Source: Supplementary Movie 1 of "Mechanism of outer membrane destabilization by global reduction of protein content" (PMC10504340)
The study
The authors ask how the BAM complex, which assembles proteins into the outer membrane, matters for the envelope, growth and shape of E. coli. They compare a strain lacking the BAM lipoprotein BamD with its parent, which carries bamA-E470K, a bamA mutation that allows cells to live without BamD.

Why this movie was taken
It shows the parent strain, bamA-E470K with bamD still present, as the reference for a matching movie of cells lacking bamD. Log-phase cells were spotted on a pad of 1% agarose in fresh LB and imaged at 37 °C with a 100x oil objective. Single panel, greyscale transmitted light (it looks like phase contrast, with cells dark and a bright halo; the paper does not name the mode). No fluorescent marker is described for this movie. One frame per minute, 81 frames; the printed clock runs from 0 to 80 min. Scale bar 5 µm.

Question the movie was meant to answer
How do single cells of this strain grow, divide and keep their shape over time on a nutrient pad?

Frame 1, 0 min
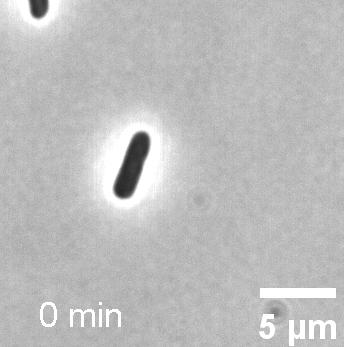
The *E. coli* cell is a pressurised rod held in shape by a stiff envelope: an inner membrane, a thin peptidoglycan wall, and an outer membrane of lipopolysaccharide, phospholipids, lipoproteins and β-barrel proteins. To grow, the cell must enlarge all three layers together. From other work, MreB-guided enzymes insert wall along the sides, FtsZ-directed enzymes build new poles at midcell, and BAM folds β-barrels into the outer membrane. BamA is BAM's catalytic barrel; BamD, normally essential, helps recruit substrates and activate BamA. The E470K change in BamA lets cells survive without BamD, but here BamD is still present, so this movie tests whether the mutation alone leaves growth, division and shape intact.

At the start, the central cell is an intact, turgid-looking rod, about 4.7 µm long and 1.3 µm wide, with smooth sides and rounded poles. Its uniformly dark body suggests that it retains dense cytoplasm, with no sign of lysis, blebbing or bulging. A shallow dent, clearer on one flank near the middle, may be early constriction, though a slight irregularity in the rod would look similar. The size fits a log-phase cell well into its cycle, but one frame cannot show growth. A second cell lies mostly out of view.

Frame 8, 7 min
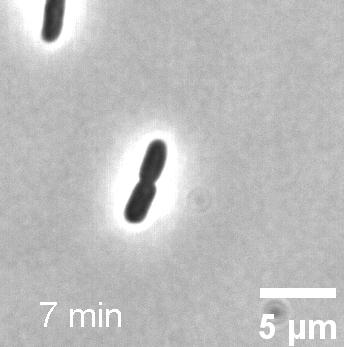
The cell is now dividing at midcell while it keeps elongating, so the shallow dent at the start was indeed early constriction. It deepens steadily, is clear on both flanks by about 4 min, and by 7 min forms a waist between two nearly equal halves. Underneath, FtsZ probably guides septal wall synthesis by FtsW and FtsI, amidases split the new wall, and Tol–Pal draws the outer membrane inward behind it, as known from other work. The halves are still joined, and whether the cytoplasm is already sealed cannot be read from the outline.

Over the same 7 min, length rises from about 4.7 to 5.8 µm, which, if exponential, implies doubling in roughly 23 min, typical of fast growth in LB. Away from the waist, width stays nearly constant and the body dark, without bulging or lysis. Envelope supply thus appears to keep pace with growth and pole building despite BamA-E470K, at least in this cell.

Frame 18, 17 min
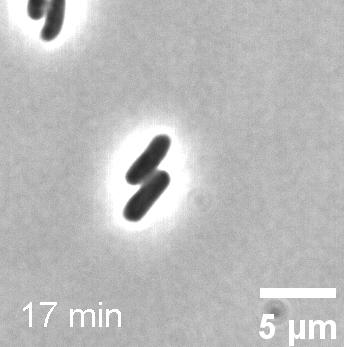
The mother cell completes division, and its two daughters come apart and slide partly alongside each other. The waist narrows to a thin junction by 12 min, and at 13 min the pair is still nearly in line; by 14 min each daughter has its own rounded new pole and the new poles have slipped past each other. This switch takes no more than 1 min, whereas the later sliding is slow. Probably, elongation against drag from the pad loaded the junction in compression, and it buckled or let go once amidases had cut the last shared wall. Such sliding is normal: about 95% of wild-type *E. coli* pairs slide this way on LB agar (PMC2818839), and old poles that grip the surface favour rapid buckling (PMC5856753).

Each daughter is now about 4 µm long. Their summed length, up from 5.8 to about 8 µm in 10 min, implies doubling in roughly 22 min, so growth did not pause for division. Both remain dark, narrow rods with intact new poles, so BamA-E470K supported a complete division here. Near the second cell, another pole has extended into view; its lineage is hidden.

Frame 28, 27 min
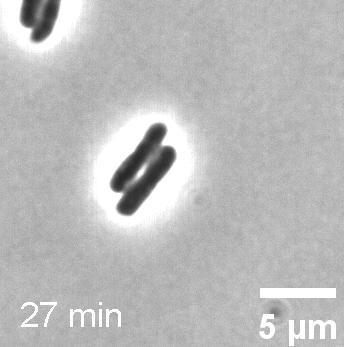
The two daughters keep elongating at full rate and fold into a side-by-side pair. Their summed length rises from about 8 to 11 µm, again a doubling time near 22 min, so each is now about 5.5 µm, with no obvious lag after birth. The old poles move little farther apart, so most of the new length goes into overlap as each new pole steadily slides along its sister's flank. Sister adhesion, capillary forces and pad drag probably favour this compact packing; the outline cannot separate them.

By 25 to 27 min, both daughters narrow slightly near midcell, most clearly the upper one, and a gap opens between their middles while their ends stay close. This probably marks early constriction in the next cycle, though slight bowing could contribute to the gap, and halo brightness exaggerates it. Near-synchrony would fit sisters born together at similar size. Neither daughter bulges or lyses, so rod shape has so far passed intact to the next generation.

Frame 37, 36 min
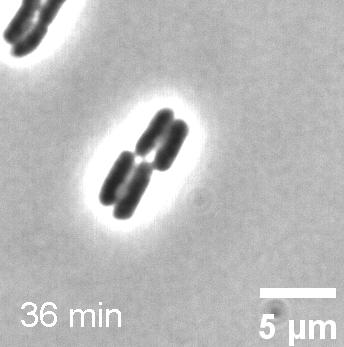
Both daughters complete a second round of division almost together, producing four rods. This confirms that the midcell narrowing at 25 to 27 min was early constriction. The upper daughter leads slightly, but both have clear waists by 30 min and only thin junctions by 32 to 34 min. Between 34 and 36 min the sister halves shift sideways at these junctions and their rounded new poles become offset, much as in the first division. Probably the last shared wall is being cut while elongation pushes the sisters against each other; the lower pair still touches, so full separation is unproven there.

The four cells are about 3.7 to 4.2 µm long, roughly 15 µm in total, so growth continues with doubling near 20 min. About 22 min separates the two rounds of sister slippage, so division keeps pace with growth and birth size is restored. All four remain smooth, dark rods, so BamA-E470K has supported two successive divisions here without visible envelope failure. In the neighbouring group, one cell now shows a probable constriction.

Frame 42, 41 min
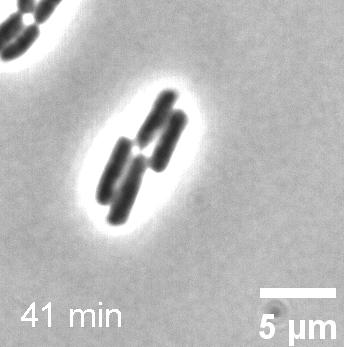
All four cells are in the growth phase between divisions: they elongate without a visible lag after separation, and none yet shows a clear new constriction. They now measure about 4.3 to 4.9 µm, and their summed length rises from roughly 15 to 18 µm in 5 min, consistent with doubling near 20 min. Sidewall synthesis and outer-membrane supply therefore still keep pace, with BAM presumably delivering β-barrels throughout.

The new poles slip only slightly farther past each other, so most of the growth drives the old poles apart and lengthens the microcolony. After the first division, growth went mainly into overlap. Flanking cells probably now resist sideways buckling, although residual attachment could also limit sliding. A faint bridge still links the poles of the lower pair; it could be envelope contact or overlapping halos.

In the neighbouring group, the suspected constriction was real: paired cells divide almost together, their poles surrounding a central gap by 40 min. This second lineage shows the same division behaviour.

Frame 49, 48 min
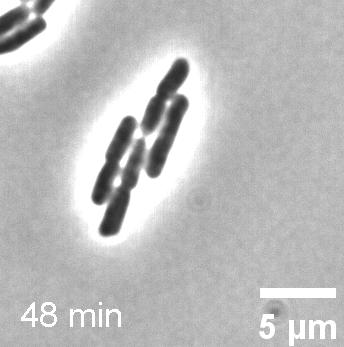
Three of the four cells enter a third round of division, while the fourth is still mainly elongating. The left and lower cells show midcell waists by 46 min; the upper cell follows at 47 min, and by 48 min its waist is as distinct as theirs. The right cell, sister of the lower one, has at most a faint midcell narrowing, although it is slightly longer than the dividing upper cell (about 5.9 versus 5.6 µm). Synchrony is thus loosening, probably through ordinary variation in when each Z-ring begins to constrict rather than a length threshold alone.

Summed length rises from about 18 to 24.5 µm, doubling in roughly 17 min. Blurred poles make the apparent speed-up uncertain, but growth clearly has not slowed. The microcolony lengthens nearly in proportion, from about 10 to 13 µm, with little further sister overlap.

The lower cell's inner half looks narrower and paler, but overlapping halos could cause this; no cell lyses or bulges.

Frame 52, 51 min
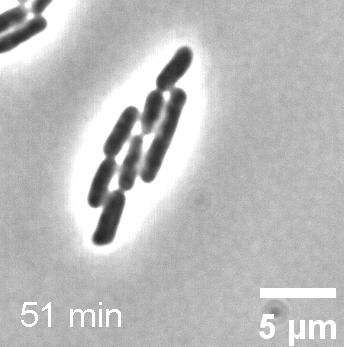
Three of the four cells bring the third division close to completion, while the right cell keeps elongating without a deep waist. In the left, upper and lower cells, the waists tighten progressively and by 51 min only thin junctions link halves with rounded new poles. Septal wall synthesis, wall splitting and outer-membrane invagination are probably all well advanced, but the halves still touch, so final separation is unproven. The upper pair already kinks at its junction, which may precede slippage as in earlier rounds.

The right cell reaches about 6.5 µm with only slight midcell narrowing, so its delay lies in constriction rather than growth.

Summed length rises from about 24.5 to 27 µm, doubling in roughly 20 min, so the faster estimate at 48 min was probably measurement error. The lower cell's inner half stays paler and tapered, yet remains intact and forms a rounded new pole, which argues against lysis.

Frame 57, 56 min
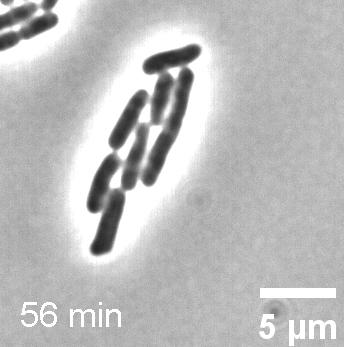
The upper pair probably separates, as its outer daughter pivots out of line while the rest of the microcolony keeps growing. This daughter's new pole swings outward, fastest between about 53 and 55 min, while its old pole shifts little. Its sister's pole ends against its flank, so they no longer meet pole to pole. Elongating cells below probably pushed the weakened junction until it buckled. The left pair stays nearly in line by a thin junction, and the lower pair touches with little further slippage, so separation timing differs between sisters.

The delayed right cell bends and probably only now starts to constrict, 8 to 10 min after its siblings, as it lengthens from about 6.5 to 8.1 µm. The bend lies near its middle, which is no narrower than at 51 min. Slight new narrowing lies off-centre, about two-fifths of the way from the outer pole, so any ring there is probably off-centre too. Growth has not waited for division.

Summed length reaches about 33 µm, still doubling in roughly 18 min. Rods stay intact, and a neighbouring lineage cell also constricts deeply.

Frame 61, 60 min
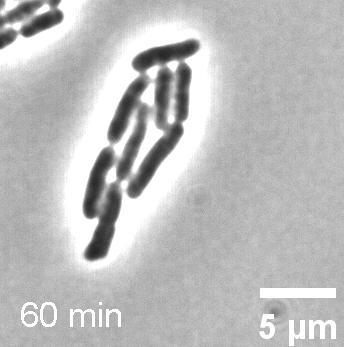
The delayed right cell brings its division close to completion, so all four lineages have now gone through a third round and the microcolony holds eight rods. A notch becomes clear at 57 to 58 min and narrows to a thin junction by 59 to 60 min. The junction buckles outward as the daughters turn into an angle, probably because elongation compresses the weakening link; final separation is unproven.

This division is unequal, with daughters of about 4.0 and 5.8 µm. The cut lies about two-fifths of the way from the outer pole, where the first narrowing appeared. An off-centre Z-ring is plausible in such a long cell, but one example cannot implicate BamA-E470K.

The outer daughter of the lower pair shows a new midcell waist and kink by 60 min at about 5.3 µm, probably opening the fourth round. Summed length reaches roughly 39 µm, doubling in about 17 to 18 min, without lysis or bulging. The paler inner cell stays narrow but keeps elongating.

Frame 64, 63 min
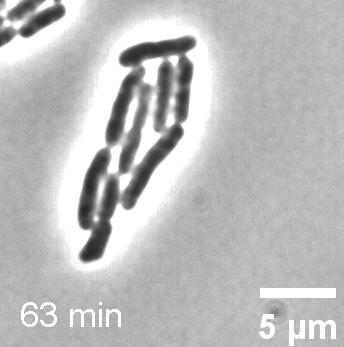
The outer daughter of the lower pair nears completion of the colony's first fourth-round division, confirming that its waist at 60 min was real. The waist deepens to a thin junction by 62 to 63 min, with the halves slightly offset. They are only about 3.1 µm each, shorter than most earlier newborns, and constriction began roughly 14 min after the mother's, against about 21 min before. This cell divides early and short, while the long daughter of the late-dividing cell still grows undivided to about 6.6 µm. Division timing thus varies around steady growth, as in normal *E. coli*.

The lower pair's new poles now slip side by side as the pale inner cell lengthens to about 6 µm and pushes between its neighbours, probably after separation. This cell and the short flanking daughter show faint midcell narrowing or pale bands, possibly the next septa.

Summed length reaches about 44 to 45 µm, doubling in roughly 16 to 18 min within measurement error, without lysis or bulging.

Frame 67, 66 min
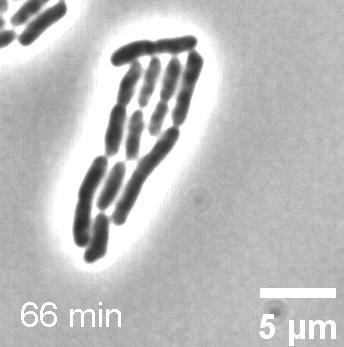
The fourth round of division now spreads through the microcolony: three more cells reach thin junctions or separated halves, while the outer cells lag. The pale inner cell's halves are already apart at 64 min. The inner daughters of the left and upper pairs follow, with waists clear by 65 min and thin junctions by 66 min. Midcell notches appear in the pivoted top cell and, more faintly, the left outer cell. The long right daughter reaches about 7.4 µm without a deep waist.

Between 63 and 64 min, the pale cell and the newborn pair below it slide into the gap beneath the top cell. The pale cell's leading pole moves about 1.7 µm and the newborn pair about 1 µm. Far faster than growth, this shift probably releases stored compression, perhaps helped by capillary forces. The pale halves come apart in that same minute, so the slide probably opened a septum that had looked only faint.

Summed length reaches about 50 µm, doubling in roughly 17 to 18 min. Paleness now covers both interior files, whose cells keep growing and dividing, favouring halo overlap over cytoplasmic loss.

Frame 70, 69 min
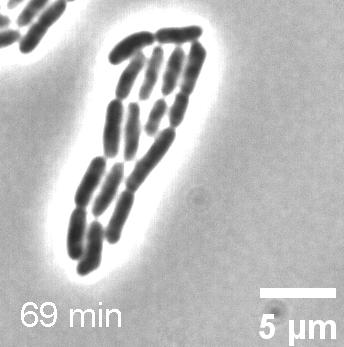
The four lagging cells now catch up, so every lineage has constricted a fourth time and the founder has become 16 rods, some still joined. The top and left outer cells tighten existing notches steadily. The long right daughter and the shorter cell beyond it, both born from the late, unequal division, show clear waists only by about 68 min and narrow junctions at 69 min. Their septal machinery was thus delayed, not disabled.

These two divisions are again unequal: about 5.0 and 3.7 µm in the long cell, 3.6 and 2.4 µm in its sister. An interior pair is also unequal (3.3 and 2.5 µm). Off-centre division is therefore no longer a single example; Z-ring placement may be less precise during fast growth or under crowding, though bends and overlapping halos blur these lengths. Without the matching strain, it cannot be assigned to BamA-E470K.

Summed length reaches about 56 µm, doubling in roughly 18 min, so envelope supply still matches growth. No rod lyses or bulges.

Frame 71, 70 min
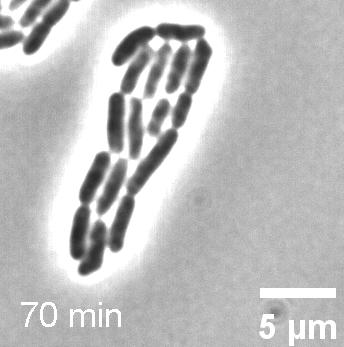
The new rods keep elongating, and the files they form slide past one another as growth finds its way out through the colony's ends. The left file stays almost fixed at its lower end, so its upper cells advance by about 0.4 µm toward the top pair. The right file extends mainly the other way, its lowest cell moving out by about 0.5 µm. These shifts are roughly what about 4% growth per minute would add along a whole file, so simple pushing is enough to explain them, without the stored-compression release suspected at 64 min.

The top pair is lifted at its junction and opens a gap beneath it, as the files below probably press on this already weakened link. Several other sisters still touch at thin junctions, so their separation remains unproven. In the neighbouring lineage, a long outer cell now shows a distinct midcell waist.

One minute is too short to refine the growth rate. No rod lyses or bulges, and darker patches inside the small interior cell are not convincing as a septum.

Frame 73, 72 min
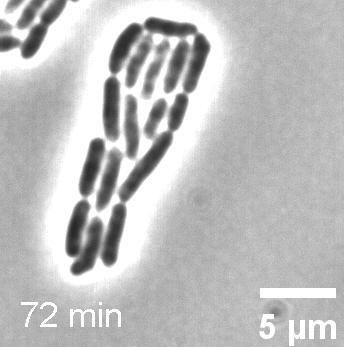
The left outer file keeps pushing toward the top pair, and its leading cell now slips off the interior rod it had met pole to pole, probably its sister. That contact gives way by 71 min, and by 72 min the two poles overlap by about 0.7 µm with a clear gap between them, so these cells have separated. The leading pole advances about 1 µm in 2 min, roughly what 4% growth per minute along the file would supply, with perhaps a small release as the contact fails.

The outer cell of the top pair keeps pivoting steadily, by about 10° in each minute, until its free pole swings down to meet the advancing file at 72 min. A steady turn fits continued pushing by growth better than a sudden release. The interior rod probably pushes up its other end, near the sister junction, while capillary forces or adhesion draw it against the colony. The right file's lowest cell again moves outward, by about 0.9 µm.

The small interior cell now looks smoother, which supports doubting a septum there. No rod lyses or bulges.

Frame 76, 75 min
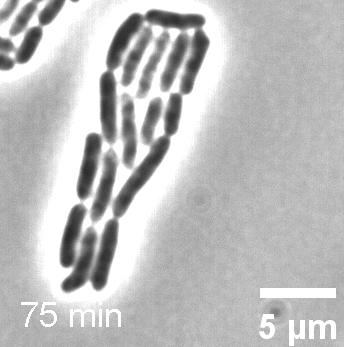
The microcolony is now mainly between rounds of division: all 16 rods elongate, and none shows a convincing new waist. Summed length rises from about 62 to 70 µm, doubling in roughly 17 to 18 min, so envelope supply still keeps up. The short interior cell and the long right daughter (about 5.5 to 6.5 µm) both gain length, so unequal birth has not stalled growth. The long cell's slight midcell bend could be early constriction, but is not yet distinct.

Most growth leaves through the narrow end. The right file's outermost cell advances steadily by about 1.6 µm and slides along the bent interior rod, whereas the wide end advances only about 0.5 µm and barely broadens. The transverse top cell has stopped pivoting and is carried outward, probably by the files beneath it. The bent rod stays hooked around its neighbour's pole, its corner rounder; contact forces probably hold this curve, rather than a local wall defect. No rod lyses.

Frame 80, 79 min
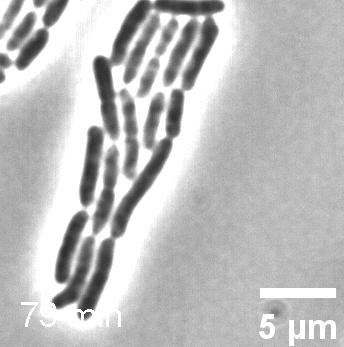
The fifth round of division now begins, and the colony's synchrony keeps loosening. Four of the 16 rods, three interior and one on the left edge, form waists during 77 to 79 min at about 5.4 to 5.9 µm. The pale interior rod under the top cell is furthest ahead, with only a thin junction by 79 min. Its halves, and those of the two other interior rods, are nearly equal, so midcell placement still works in these crowded cells.

The long right cell reaches about 7.6 µm without a waist, far longer than the rods now dividing, so length alone does not trigger its constriction. Its late previous division may explain the delay.

The left-edge rod's upper pole swings outward by 79 min, slipping off the cell above, probably because both elongating cells load their end contact until it buckles. The narrow end advances by about 2 µm and the wide end by about 1 µm.

Summed length reaches roughly 82 µm, still doubling in about 17 to 18 min, with no lysis.

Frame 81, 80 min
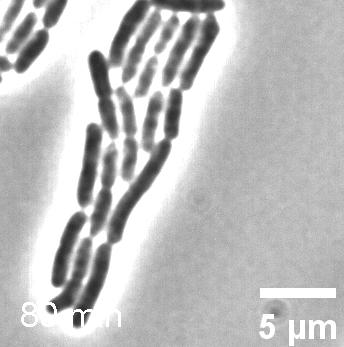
The fifth round of division continues as the movie ends. The same four rods tighten their waists: the interior halves meet only at thin junctions, although final separation is still unproven. The left-edge rod's upper pole moves outward by another 0.5 µm and its waist kinks slightly, probably because the cell above now presses on its flank rather than its tip. The long right cell lengthens slightly to about 7.7 µm, still without a waist, so its division remains delayed. The transverse top cell is now cut by the edge of view, so an early waist there could be missed. The narrow end advances by about 0.5 µm, in line with steady growth along the files.

Over 80 min the founder's 4.7 µm has become roughly 85 µm of rod, about 4.2 doublings at a mean of 19 min, with no lysis or bulging. In this lineage, BamA-E470K with BamD present therefore supports fast growth, repeated division and rod shape, with some scatter in timing and septum placement. Subtle outer-membrane barrier defects would not show here, and the effect of losing BamD needs the matching movie.

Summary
*E. coli* grows by enlarging the cytoplasm, peptidoglycan wall and outer membrane together, then building two new poles at each division. From other work, FtsZ guides septal wall synthesis and BAM inserts β-barrels into the outer membrane; neither is visible here. The founder, a 4.7 µm rod already slightly constricted at 0 min, divides by about 14 min, and its daughters slide alongside each other. A second, nearly synchronous round gives four rods by 36 min. The third round begins at 46 to 48 min and yields eight by 60 min, with one cell dividing late and unequally. The fourth runs from about 60 to 69 min, giving 16 rods, some still touching. A fifth is underway in four rods at 80 min. Summed length reaches about 85 µm, a mean doubling of 19 min. As files form, elongation pushes cells past each other, buckles division junctions and drives the colony outward, mostly along its long axis.

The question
The movie answers this clearly for one lineage, but only partly for the strain. Cells elongate without visible pauses, divide every 20 min or so, and stay rods without lysis or bulging. Frames at 0, 36, 60, 70 and 80 min show one, four, eight, 16 and 16 rods, the last with four constricting. So BamA-E470K with BamD present permits rapid growth and repeated division. Shape holds in outline, but apparent width falls, and some divisions are late or off-centre. The neighbouring lineage divides similarly but is mostly out of view. This movie alone cannot show barrier defects, BAM activity or the effect of losing BamD. In the matching movie, rods lacking BamD vary in width, and two shed large pale blebs from 46 min, then fade and stop growing. No rod does that here; the pale interior rods keep growing and dividing.

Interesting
Rods look thinner with time, from about 1.3 µm at 0 min to 0.85–0.95 µm in edge cells at 75 min, while length doubling shortens from about 22 to 18 min. Neighbouring halos probably erode the outlines: the founder held 1.3 µm while alone, thinning began once daughters lay side by side, and at 56 min the most exposed rod measured about 1.15 µm against 0.75 µm for the palest interior one. Real thinning during adaptation to the pad is not excluded; length would then overstate volume growth. A membrane dye and isolated cells would test it.

The cell that divided late at 60 min constricted about two-fifths of the way along, and its long daughter's own long daughter is still undivided at about 7.7 µm at 80 min, while other rods divide at 5.4 to 5.9 µm. The Z-ring may assemble late or off-centre in this branch, perhaps by chance. The delay is certain, its cause is not. FtsZ and nucleoid markers, with many lineages including wild type, would test it.

The rod at the narrow end is angled by about 65 min and stays bent around its neighbour to 80 min. Contact may hold it elastically, or growth may have fixed the curve in the wall. The bend is clear, the mechanism uncertain. Freeing the cell would distinguish immediate recoil from slow straightening.

